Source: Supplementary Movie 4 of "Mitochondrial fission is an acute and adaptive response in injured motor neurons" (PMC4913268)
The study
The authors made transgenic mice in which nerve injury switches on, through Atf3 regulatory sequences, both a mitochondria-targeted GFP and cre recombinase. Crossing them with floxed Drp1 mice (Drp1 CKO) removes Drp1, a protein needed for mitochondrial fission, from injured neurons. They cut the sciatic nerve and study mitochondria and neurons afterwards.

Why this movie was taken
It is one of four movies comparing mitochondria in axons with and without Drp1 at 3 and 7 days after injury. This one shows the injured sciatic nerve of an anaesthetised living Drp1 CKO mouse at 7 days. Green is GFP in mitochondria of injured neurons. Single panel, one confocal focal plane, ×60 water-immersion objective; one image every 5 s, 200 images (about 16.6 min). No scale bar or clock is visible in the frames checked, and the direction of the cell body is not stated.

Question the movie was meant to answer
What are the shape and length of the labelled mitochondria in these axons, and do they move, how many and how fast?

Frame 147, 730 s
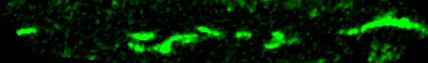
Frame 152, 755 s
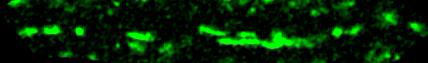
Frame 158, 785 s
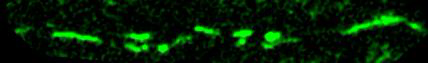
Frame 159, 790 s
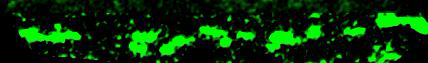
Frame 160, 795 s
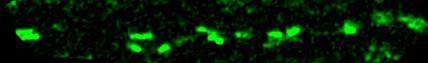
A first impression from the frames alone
Two long mitochondria probably meet, form a joined profile and part in opposite directions. Seen: at 730-735 s one long profile lies near the side-by-side pair and another near the solitary mitochondrion. At 755 s a continuous profile about as long as both together runs beneath the rods and clump. By 765-785 s two long profiles of roughly the original lengths lie on exchanged sides. Inference: the likeliest reading is passage within one axon without lasting fusion or collision arrest, which matters if Drp1 loss makes mitochondria too long to haul. Brief fusion with exchange, or a swap of identity, is possible but less likely.

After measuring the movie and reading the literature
Two long mitochondria pass each other, once
In one event in an injured mouse nerve lacking the mitochondrial division protein Drp1, two long mitochondria travelling in opposite directions along closely overlapping paths went past each other within about 10-15 seconds and separated at similar lengths, with no lasting fusion or jam.

Limits first. This is one event in one movie. Same-axon position, content mixing and dependence on Drp1 could not be tested: one colour, partly saturated, one plane, 5 s frames and no membrane marker.

Mitochondria travel both ways in axons, and two that meet may pass, fuse or block each other. Over-long mitochondria, as after Drp1 loss, might pass less easily. The first reader proposed that two long ones met and passed.

The pixels support that. B enters from the left, pauses about 100 s and restarts rightward at about frame 144. A enters from the right at frame 145. They meet at frame 150 (745 s), form one 57 px profile at frame 151 and are apart by frame 153. The long profile at 755 s, which the reader took as the meeting, is the pair just after passing. Mean lengths change little: A 57 to 51 px, B 53 to 50 px.

Did they pass or turn back? A's fitted speed is -26.8 px per frame before and -28.3 after. Turning back would require both to halt between frames 150 and 152, then leave at each other's speed, and would leave a profile near 105 px at frame 151 instead of 57. B's incoming speed predicts its position at frames 152-154 within 14 px. Against a simple picture, steps are uneven, B decelerates so its later fit does not connect back, and summed signal does not rise at full overlap. Passing remains much the best reading. The tracks lie 3.6 px RMS apart and share the same bends, so one axon is likely but inferred. Lasting fusion is excluded; brief contact or exchange is not.

In the other three movies the search that recovers A finds no clear long leftward traveller, so there is no control comparison and nothing can be attributed to Drp1 loss.

The source paper reports that Drp1-deficient motile mitochondria are long, slower and fewer at day 7, and cites rare fusion on meeting. Figures 4 and 5 and Supplementary Figure S6 do not show opposed passing.

The nearest known result is that about one contact in 14 fuses in cultured neurons; a simulation also predicts that long, stiff mitochondria jam less, and two-way traffic in mouse nerve is established. What remains new is a single documented pass in a Drp1-deficient injured nerve. It is real and correctly read, but expected, so interest is low to modest. Two-colour mitochondria, an axon marker and faster imaging, with Drp1-positive controls, would decide the rest.

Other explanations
1. Reversal with swapped identities, about 3%. For: one merged frame and uneven steps. Against: the reversal test and the 57 px profile at f151.
2. Brief fusion and separation, about 7%. For: the f152 profile has no visible gap, and single-colour GFP cannot rule out content exchange. Against: it must form and resolve within about 10-15 s, with similar lengths on both sides and without Drp1, the usual fission protein.
3. Two axons overlapping in projection, about 25%, compatible with passing. For: no membrane marker, single plane, centre lines up to about 6-8 px apart in places. Against: shared curved path and both in focus together.
4. Splice, drift or display artefact, under 2%. No duplicate frames and stationary objects hold position; the scaling glitches at f118 and f159 lie outside the event.

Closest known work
Nearest in finding: PMC4798454 (opened, conference abstract): in cultured cortical neurons only about one in 14 mitochondrial contacts leads to fusion. Same principle; in vitro, no Drp1 loss stated.
PMC13131547 (opened, passages; 2026 preprint): simulated anterograde-retrograde encounters; elongated, rigid mitochondria stay aligned and are less prone to jam. Model only; it also says very large mitochondria from fission loss could be blocked.
PMC4913268 (source, opened): long Drp1-deficient mitochondria move; rare fusion cited; no passing described.
PMC4705540 (opened, passages): fly larval axons, where moving mitochondria fuse with or simply pass stationary ones.
PMC3876979 (opened, passages): two-way mitochondrial traffic in living mouse nerve, with mobile mitochondria over 3 µm common at 50 Hz.
PMC11544082 (opened, passages): two-way mitochondrial traffic through nodes of Ranvier in mouse sciatic nerve.
PMC6258764 (opened, opening passages): MFF loss lengthens axonal mitochondria without affecting trafficking.
PMC6823667 (opened, passages): review of cargo bypassing crowding.
Left as new: one documented pass of two long mitochondria in a Drp1-deficient, injured nerve in vivo.

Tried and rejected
- First line search failed its positive control: best leftward score in S4 2.87, below shuffled maximum 2.97, and not at A. Discarded; the width-matched search recovered A.
- Summed intensity through the meeting showed no rise at full overlap, but is limited by saturation and window clipping; not usable for mixing.
- B's late fit does not connect to its incoming path because B decelerates; the f148-150 fit was used instead, chosen after seeing this.
- Brightness as an identity marker: right order, too noisy to rely on.
- No µm calibration taken: Fig. 5B could not be matched to this movie.
- B restarting as A enters: one coincidence, no claim.

